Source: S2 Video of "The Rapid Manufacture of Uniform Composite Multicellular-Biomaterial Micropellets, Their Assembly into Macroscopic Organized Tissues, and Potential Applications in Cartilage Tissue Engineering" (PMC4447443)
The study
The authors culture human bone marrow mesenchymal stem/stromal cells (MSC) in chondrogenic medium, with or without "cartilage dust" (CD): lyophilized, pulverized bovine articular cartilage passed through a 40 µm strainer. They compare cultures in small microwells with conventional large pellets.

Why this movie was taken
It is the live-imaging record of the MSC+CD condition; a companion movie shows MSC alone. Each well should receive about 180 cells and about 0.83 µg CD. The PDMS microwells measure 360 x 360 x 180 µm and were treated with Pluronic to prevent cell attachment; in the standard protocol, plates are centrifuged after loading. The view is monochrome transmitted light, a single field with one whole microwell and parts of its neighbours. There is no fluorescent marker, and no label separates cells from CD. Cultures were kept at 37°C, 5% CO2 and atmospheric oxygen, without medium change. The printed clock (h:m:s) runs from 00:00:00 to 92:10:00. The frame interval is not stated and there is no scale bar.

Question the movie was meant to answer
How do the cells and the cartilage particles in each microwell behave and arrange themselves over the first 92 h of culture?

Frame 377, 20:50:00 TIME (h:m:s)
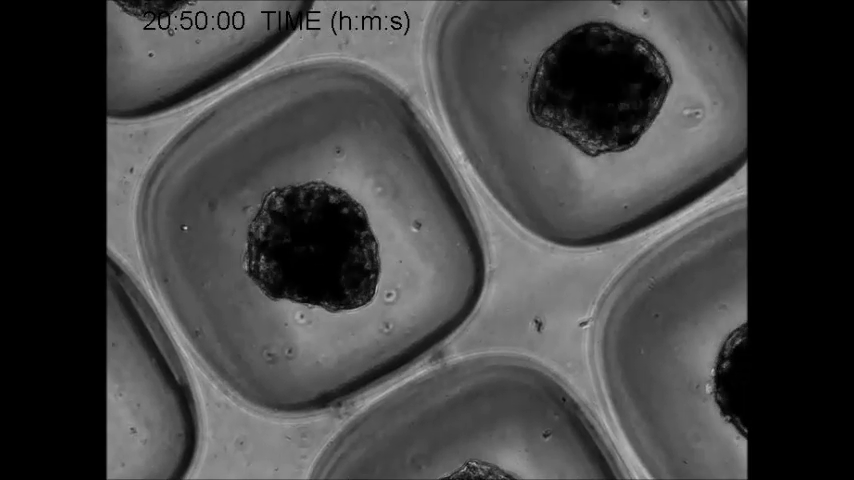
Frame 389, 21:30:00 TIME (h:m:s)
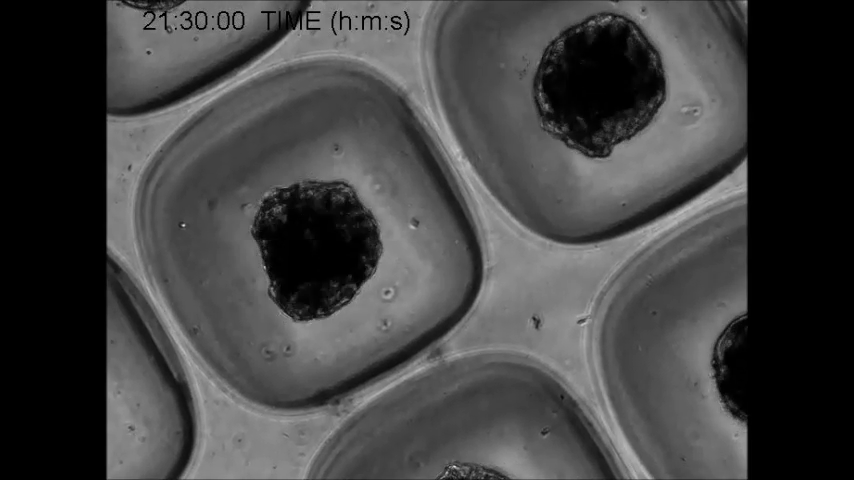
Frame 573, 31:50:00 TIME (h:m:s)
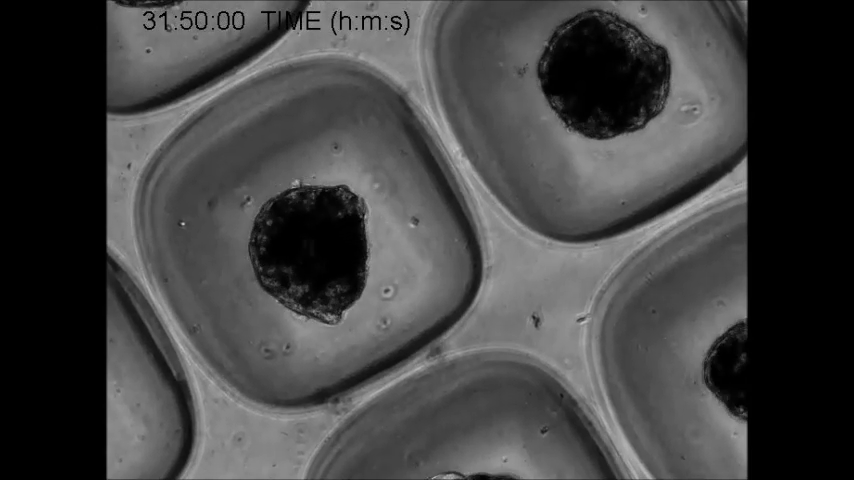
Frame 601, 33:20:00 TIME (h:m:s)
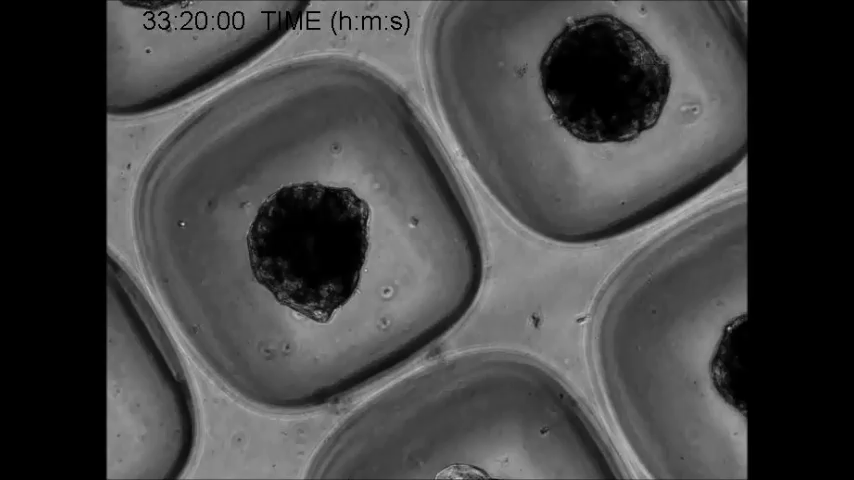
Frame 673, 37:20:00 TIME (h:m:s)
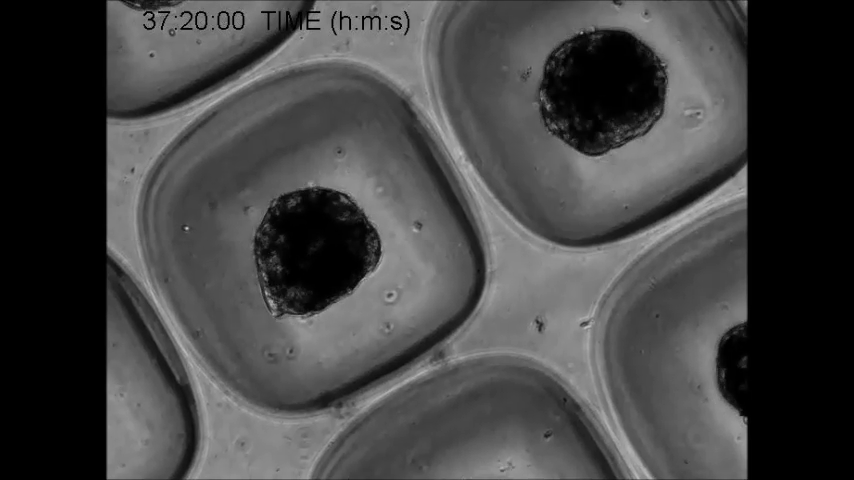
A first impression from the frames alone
Dust-laden aggregates turn as rigid units, with long stalls, reversals and fast slips. Seen: corners, flat flank, pale patches and beads keep their relative places while the central body turns. It turns roughly 120° in under 3 h (about 38:50-41:40), about 50° in roughly 20 min (60:50-61:10), and makes a full reversal at 64-70 h, separated by hours with little motion. Floor debris stays put. Inference: surface-cell traction accumulates, slips and changes which patch wins. The timing resembles stick-slip more than smooth persistent rotation. Known: collective migration can rotate other spheroids. According to the notes the cell-only companion also rotates, so dust is not required. The dust makes the turning easy to track and may couple the cells into one stiff load. The background does not mention rotation.

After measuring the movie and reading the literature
Cell clumps turn in irregular jerks
Three of three small stem-cell clumps that could be followed, two with ground cartilage and one without, twisted back and forth in irregular jerks of up to about 60 degrees in ten minutes, with timing that was overall unrelated between clumps; what drives the turning was not tested.

What could not be tested comes first. There is no movie of dust without cells, no inhibitor and no label, and frames are ten minutes apart, so neither the motor nor a true slip can be shown.

What is seen is solid. Three of three trackable pellets turn: two with dust and one without. In the dust pellets, pale windows and corners make orientation readable. The central pellet swung 120 degrees clockwise between 38:50 and 41:40, about 50 degrees in 20-30 minutes near 61 h, and 90 degrees forward then 95 back between 64 and 70 h: all three turns the first reader described. Rim and core of both dust pellets move together over ten-minute steps. The well walls turn by at most 0.4 degrees per step after 20 h, and floor debris stays put by eye.

The timing is mostly local. None of three pairs of pellets shows a significant overall correlation, and turning does not increase with stage shifts; in the upper well the relation is significantly negative. Yet all three pellets have large steps at 21.5-21.7 h, the cell-only one in the opposite sense, and I did not test such coincidences. A shared disturbance at that moment remains possible. I infer, at about 75%, that each pellet's own cells supply the torque.

The stick-slip reading is weak. Steps are heavy-tailed in dust pellets, and some of that remains after slow activity changes are removed. The upper pellet's longest quiet run exceeds shuffled data, while the central one's does not. But from 42 to 55 h the central pellet accumulated 464 degrees of back-and-forth within a 50-degree range, so it was not stalled. The 28 and 31 large steps show neither backward loading nor excess recoil. A bursty random walk with some short persistent runs fits as well; the cell-only pellet is slightly more persistent than its shuffle.

The source paper partly reports the movement: the micropellet 'rolls around the microwell' and takes in matrix. I found no measurement in the text read. Figures 1, 3 and 5 and Table S1 do not show motion; Figures 2, 4, 6, S1 Fig and the dataset were not opened. Rotation and reversal of confined cell groups is a known phenomenon. What is left as new is a measurement in three mesenchymal pellets, and I found no earlier one in a search limited to open titles and abstracts. The result is real, ordinary in kind and of modest interest; any effect of dust on pacing rests on two pellets against one.

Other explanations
Driver:
(1) Plate disturbance, vibration or medium flow: about 13%. Shared timing is expected; overall absent (0 of 3 pairs) but the 21.5 h coincidence is unexplained.
(2) Passive rebalancing of an uneven body as it compacts or edge cells divide: about 10%. Against: turning continues long after compaction, and central mean |step| peaks at 60-70 h, 9.3 deg.
(3) Tracking, drift or focus artefact: under 2%; visible by eye in checks.
Timing, a separate question:
(4) True stick-slip (load, stall, release): about 15%. For: excess kurtosis 5.0 and 8.4 in dust, 1.6 in the noisier cell-only aggregate; after local normalisation 1.9, 3.4 and 0.2, so some excess remains. The upper well's longest quiet run (17 steps of <=4 deg) exceeds its shuffled 95% value of 14. Against: the central run (10) does not exceed 11.0; cell-only 8 against 8.0. The 28 and 31 large steps (>=15 deg) in dust aggregates are followed by a net return within 30 min in 46% and 45%, and the preceding 30 min tends to go the same way (median +8 deg): no sign of backward loading or recoil. 10-min sampling cannot resolve slips.
(5) Persistent rotation as in acini: unlikely as the main mode, but not a pure random walk. MSD exponents 1.11 and 1.06 (dust) lie inside their shuffles; cell-only 1.22 lies above its shuffle range (0.80-1.17). Direction persists in 0.53, 0.63 and 0.54 of successive large-enough steps; lag-1 autocorrelation is 0.27 and 0.38 in dust at 6-36 h.

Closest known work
Nearest, opened: PMC4447443, the source itself. Same: pellets move by themselves ('rolls around'). Left as new: measured turning, its reversals and its independence between wells. Measured motion is mainly in the image plane, with the centroid wandering 2-3 px (SD) for a radius of about 55 px; rolling about horizontal axes was not measured and is not excluded.
PMC4686989, opened by keyword: model of coherent rotation in confined epithelial sheets; synchronous division reverses direction in about 60% of simulations; it cites rotating mammary acini (Tanner 2012, PMC3277511, not in the open collection; Wang 2013, PMC3538193, not opened). Same: collective rotation with reversals. Differs: epithelium, model, mostly persistent.
PMC9943890, title and abstract only: rotation of 2D T84 colonies.
PMC4550660, opened by keyword: microwell micropellets; no match for rotation or live imaging.
PMC6023212, opened by keyword: time-lapse of microwell spheroid aggregation; returned passages concern size and circularity only.

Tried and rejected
First tracker gave false jumps of about 100 deg in the upper aggregate from segmentation failures (11 frames); fixed by temporal median in a check. A check returned nothing and was rerun. Shared torque between wells: 0 of 3 pairs at zero lag; lags up to 0.12 untested; the coincidence at 21.5 h is left open. Stage shifts driving turns: not supported (rho -0.07, -0.16, 0.02; the -0.16 is significant but in the opposite direction). Shear of rim against core: none in 2 of 2 dust aggregates; no conclusion for cell-only. Recoil or backward loading around large steps: not found. Dust increasing rotation: not supported; mean |step| is larger without dust in 8 of 9 ten-hour bins, but so is tracking noise.

